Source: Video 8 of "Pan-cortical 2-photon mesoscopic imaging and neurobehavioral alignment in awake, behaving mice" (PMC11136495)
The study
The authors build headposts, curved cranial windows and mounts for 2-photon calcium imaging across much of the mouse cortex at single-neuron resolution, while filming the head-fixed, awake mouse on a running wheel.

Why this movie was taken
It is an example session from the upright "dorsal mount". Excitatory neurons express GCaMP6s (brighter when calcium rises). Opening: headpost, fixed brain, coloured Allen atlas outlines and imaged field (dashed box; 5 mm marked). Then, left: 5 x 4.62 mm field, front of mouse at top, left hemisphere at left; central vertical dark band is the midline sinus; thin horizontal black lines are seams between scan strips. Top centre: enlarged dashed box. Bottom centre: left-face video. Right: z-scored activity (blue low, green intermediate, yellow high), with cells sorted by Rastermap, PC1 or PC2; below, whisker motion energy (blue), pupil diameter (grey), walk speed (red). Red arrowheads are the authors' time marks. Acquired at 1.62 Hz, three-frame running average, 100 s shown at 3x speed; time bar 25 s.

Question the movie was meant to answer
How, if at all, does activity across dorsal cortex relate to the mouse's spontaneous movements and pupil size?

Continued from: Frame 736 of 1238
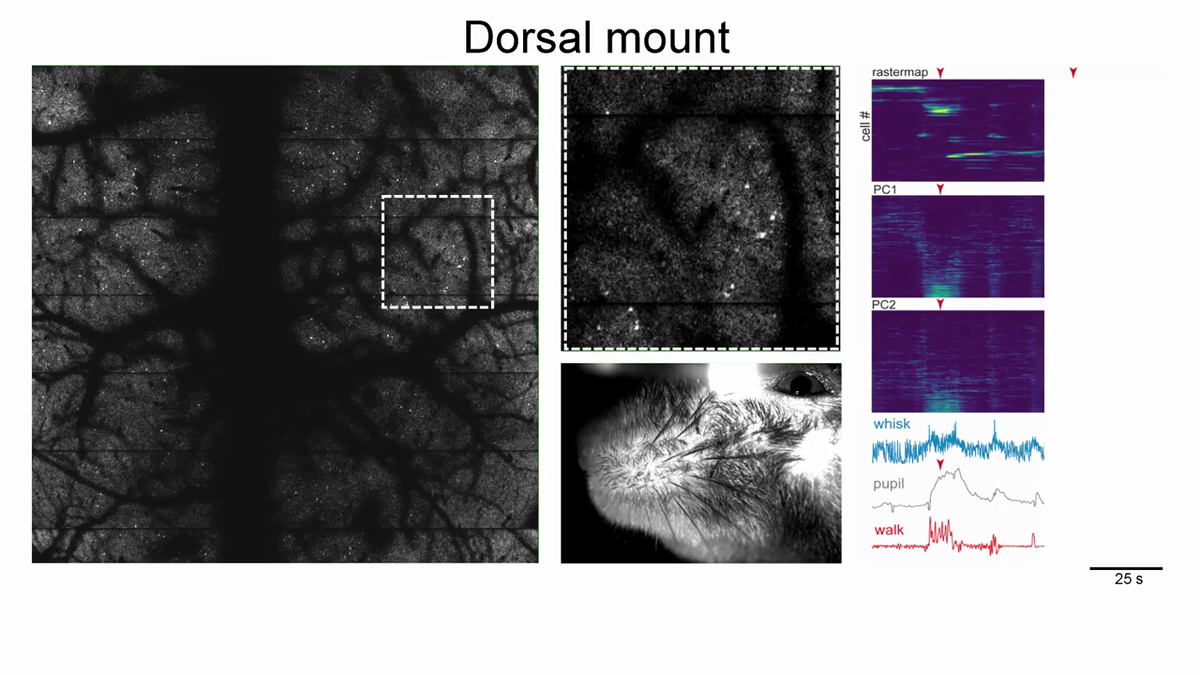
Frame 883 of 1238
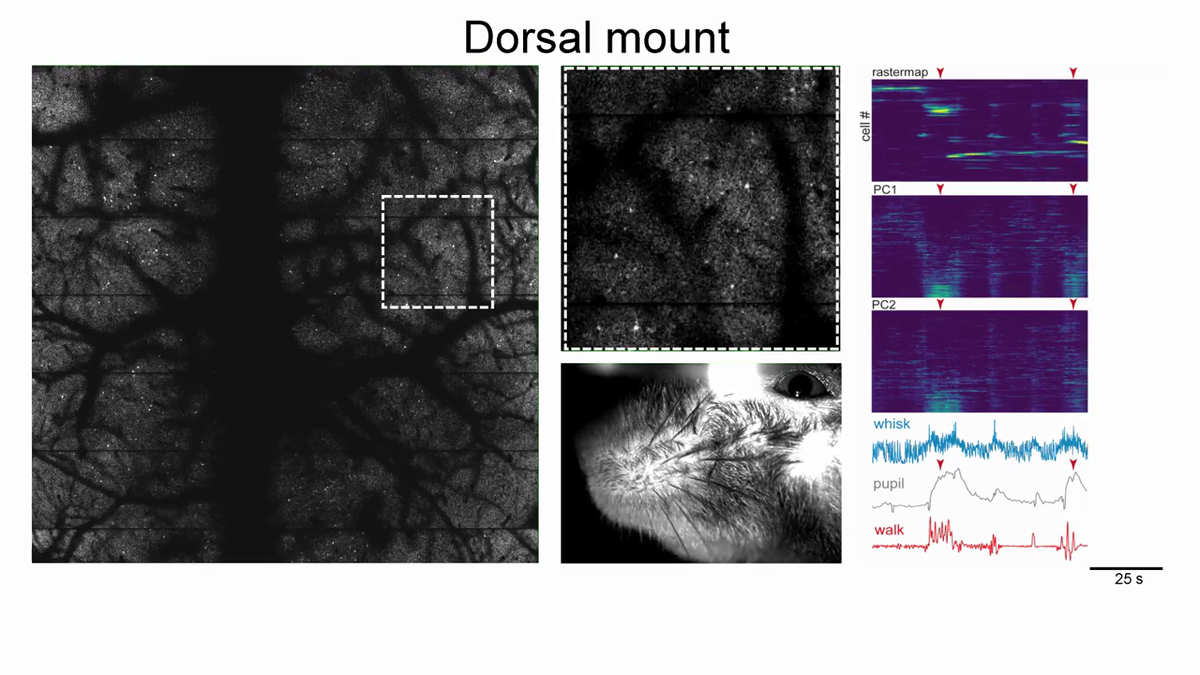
The cortex returns to a broadly active state during a third bout of walking, about 65–71 s into the trace, but the neurons fire in a different combination. In the pause before it, the stillness-preferring neurons recover again; as whisking rises at about 64–65 s they begin to fall, and they are nearly silent once the mouse walks. This is the second clear reversal between the two ends of the PC1 order, so the exchange looks like a repeatable switch. Many cells in the enlarged patch brighten near walking onset, and most fade over the next several seconds. The eye opens wide, the pupil dilates steeply to nearly its first-walk peak, then begins constricting as the mouse stops. The walking-active end of the PC1 order lights up more than in the two brief bouts, though less than in the first.

The strong Rastermap group of the first walk responds only weakly, while a previously quiet group switches on mid-bout and stays strong after walking ends. Walking and arousal therefore seem to set a shared background, while motor detail, posture or context probably selects the ensemble; the wheel speed, swinging both ways, suggests a different movement. This near-full dilation in a shorter bout weakens my idea that duration governs arousal.

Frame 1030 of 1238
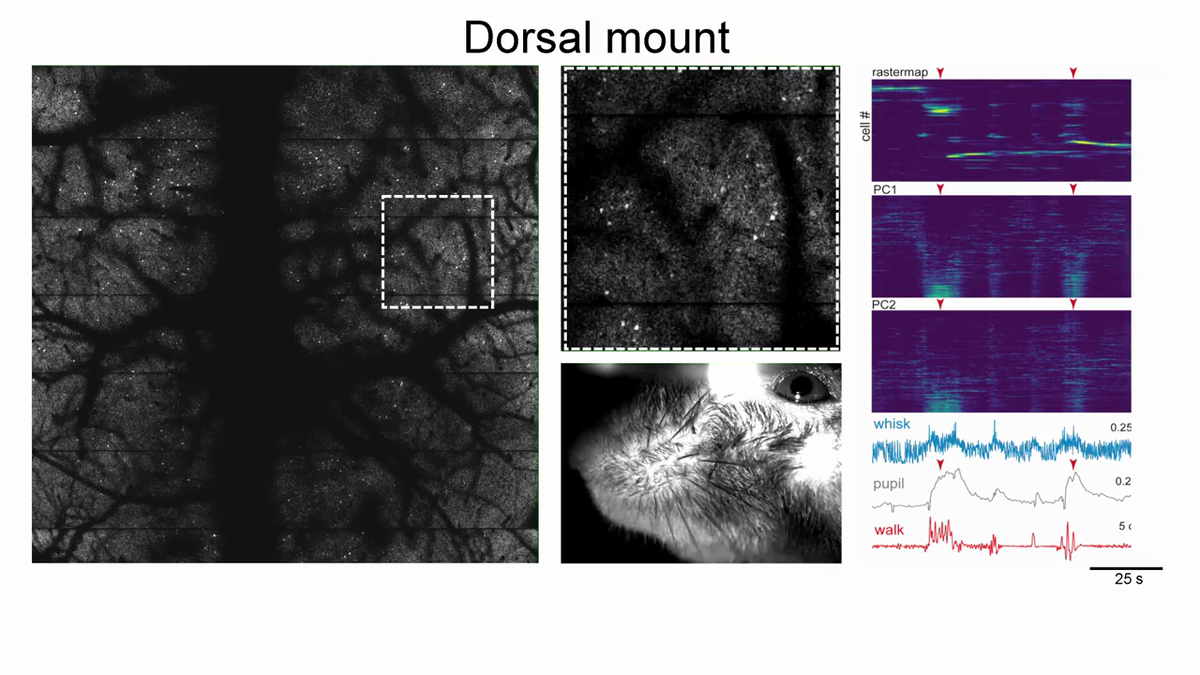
The cortex leaves its third walking state and swings back to its stillness pattern, while one ensemble stays active long after the movement. Over about 75–88 s the mouse barely walks, whisking motion energy falls back toward its lower, fluctuating level, and the pupil constricts over several seconds. The walking-active end of the PC1 order has dimmed by the start of this stillness, again faster than the pupil. The neurons that walking silenced resume firing from about 75 s and are back near their opening level by about 80 s, sooner than after the first walk.

The Rastermap group that switched on mid-bout weakens only gradually over more than 15 s, its band drifting along the sorting order as if firing passes between related cells. This outlasts GCaMP6s decay, so recurrent input, posture or a lingering internal state probably sustains it. It is not the main group that persisted after the first walk, so similar stillness can follow with different ensembles.

In the enlarged patch, cells beside the lateral vessel brighten again during the stillness, with several bright by the end, when a faint mid-order PC1 band and a slight redilation also appear. Walking is therefore not required to recruit them; local or unmeasured behavioral signals probably contribute. The opening Rastermap group remains quiet.

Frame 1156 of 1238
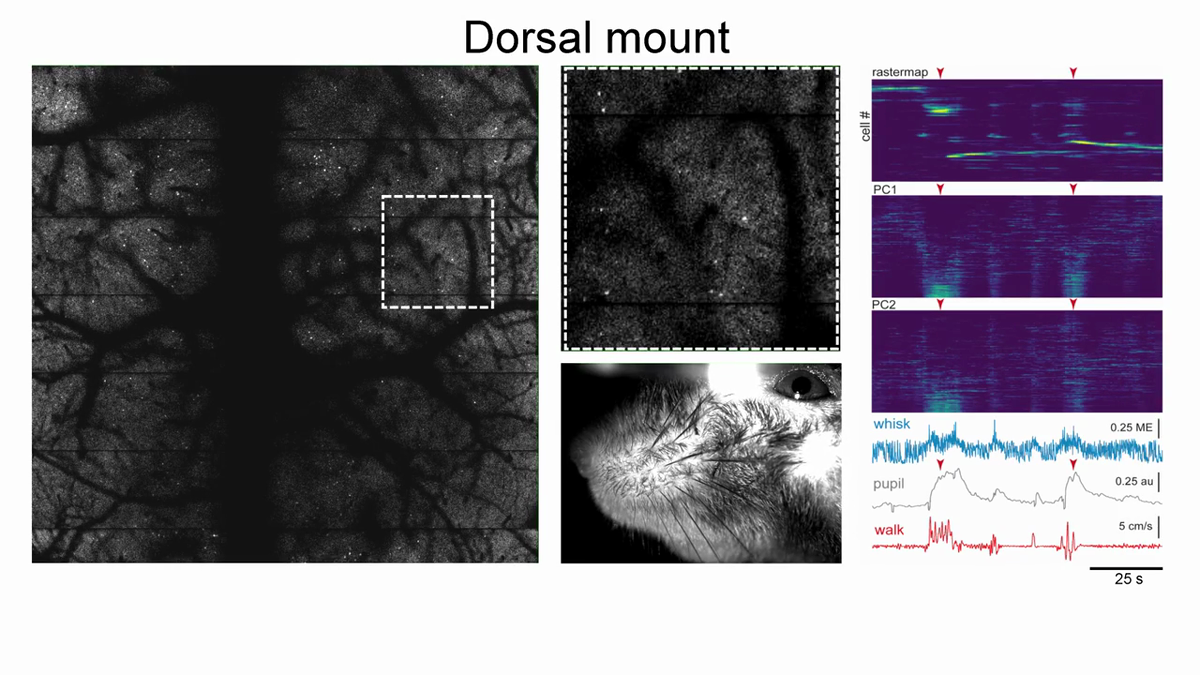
The cortex stays in its quiet state to the end of the session, at about 100 s, with small groups of neurons still taking turns to fire. The mouse remains almost still, whisking is low and fluctuating, and the pupil, after a slight dilation that ends near 92 s, returns close to its pre-walk size. A weak band of activity in the middle of the PC1 order fades with that dilation, so small arousal changes may recruit neurons without walking. The walking-active end stays silent, while the stillness-preferring end is as active as at the opening, or slightly more.

In the enlarged patch, the vessel-side and rear, medial cells lose their GCaMP6s signal within a few seconds, and another cell medial to the vessel brightens. The third-walk Rastermap ensemble is weaker but still active over 25 s after it switched on, now with the pupil constricted. High arousal, as pupil size indexes it, is therefore an unlikely sustainer; recurrent input or posture remains possible.

Across this session, two populations alternate, one firing with sustained walking and dilation and one in stillness, whereas individual ensembles follow their own timing. The opening Rastermap group is the exception: it never clearly returns, although many other cells silenced by the first walk do.

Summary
Excitatory neurons across dorsal cortex exchange signals between areas while movement commands, sensory feedback and neuromodulators change their excitability; GCaMP6s reports bouts of firing, smoothed over seconds. The opening shows only a fixed-brain map and a fade into one still image. In the live session, the mouse first whisks while nearly stationary, and a narrow Rastermap group fires until about 18 s. From about 16 s the population reorganizes, and at about 19–20 s the mouse starts walking, the pupil dilates and whisking motion energy rises; one end of the PC1 order activates while the other falls silent. Main walking stops near 28 s; the broad activity is gone by about 32 s, before the pupil has constricted. Brief movements at about 42 and 56 s bring small dilations and weak population recruitment, though the first lights up many cells in the enlarged patch. The silenced neurons resume firing in stillness (about 47–54 s), fall silent again with walking at about 65–71 s, and recover by about 80 s. That last walk brings near-full dilation and a different Rastermap ensemble, which remains active, though weakening, to the end at about 100 s. In the enlarged patch, neighbouring cells take turns firing throughout.

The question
The movie answers this partly. Many neurons follow a shared state with two opposed populations: walking, whisking and dilation coincide with broad activation at one end of the PC1 order, strongly in the long and late bouts and weakly in the brief ones, while neurons at the other end fire in stillness and fall silent in the strong bouts (frames 442, 736, 883, 1030, 1156). A running class and a sitting class were also found in other sensorimotor recordings (PMC11706777). Before the first walk the shift leads the wheel by 2–3 s, so it is not simply a response to walking. The relation is selective, since different Rastermap groups join different walks and some stay active in stillness. Whisking alone brings no broad activation (frame 295). Pupil and movement mostly change together, although PC1 activity fades first (frame 589). The field brightens in both hemispheres during the long walk, most in front near the midline and laterally halfway back, but the rasters do not place individual cells. Four bouts cannot establish causation.

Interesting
1. Two ensembles outlast walking, one from about 26 s and another from about 68 s, the latter while the pupil constricts. Recurrent input, posture or context could sustain them. I am confident of the persistence, less of its origin: the imaged structure looks as similar between late and early rest as between neighbouring rests, which argues against a large lasting focus shift but not a small one, and sorting could create the band's apparent drift. A calcium-insensitive label and body-posture tracking would test this.

2. The opening Rastermap group stops close to walking onset and never clearly returns, although the wider population silenced by that walk recovers in each longer rest. Walking-recruited inhibition could explain the repeated silencing but not this permanent stop; a one-time change of posture, context or internal state, or a small focus shift, is possible. Confidence in a biological switch is low; repeated bouts with interneuron imaging would help.

3. Similar dilations near 30 and 70 s accompany different ensembles, so arousal may set a background while motor detail selects cells. Confidence is moderate; match many bouts by pupil, speed and gait, then map each ensemble onto the atlas.

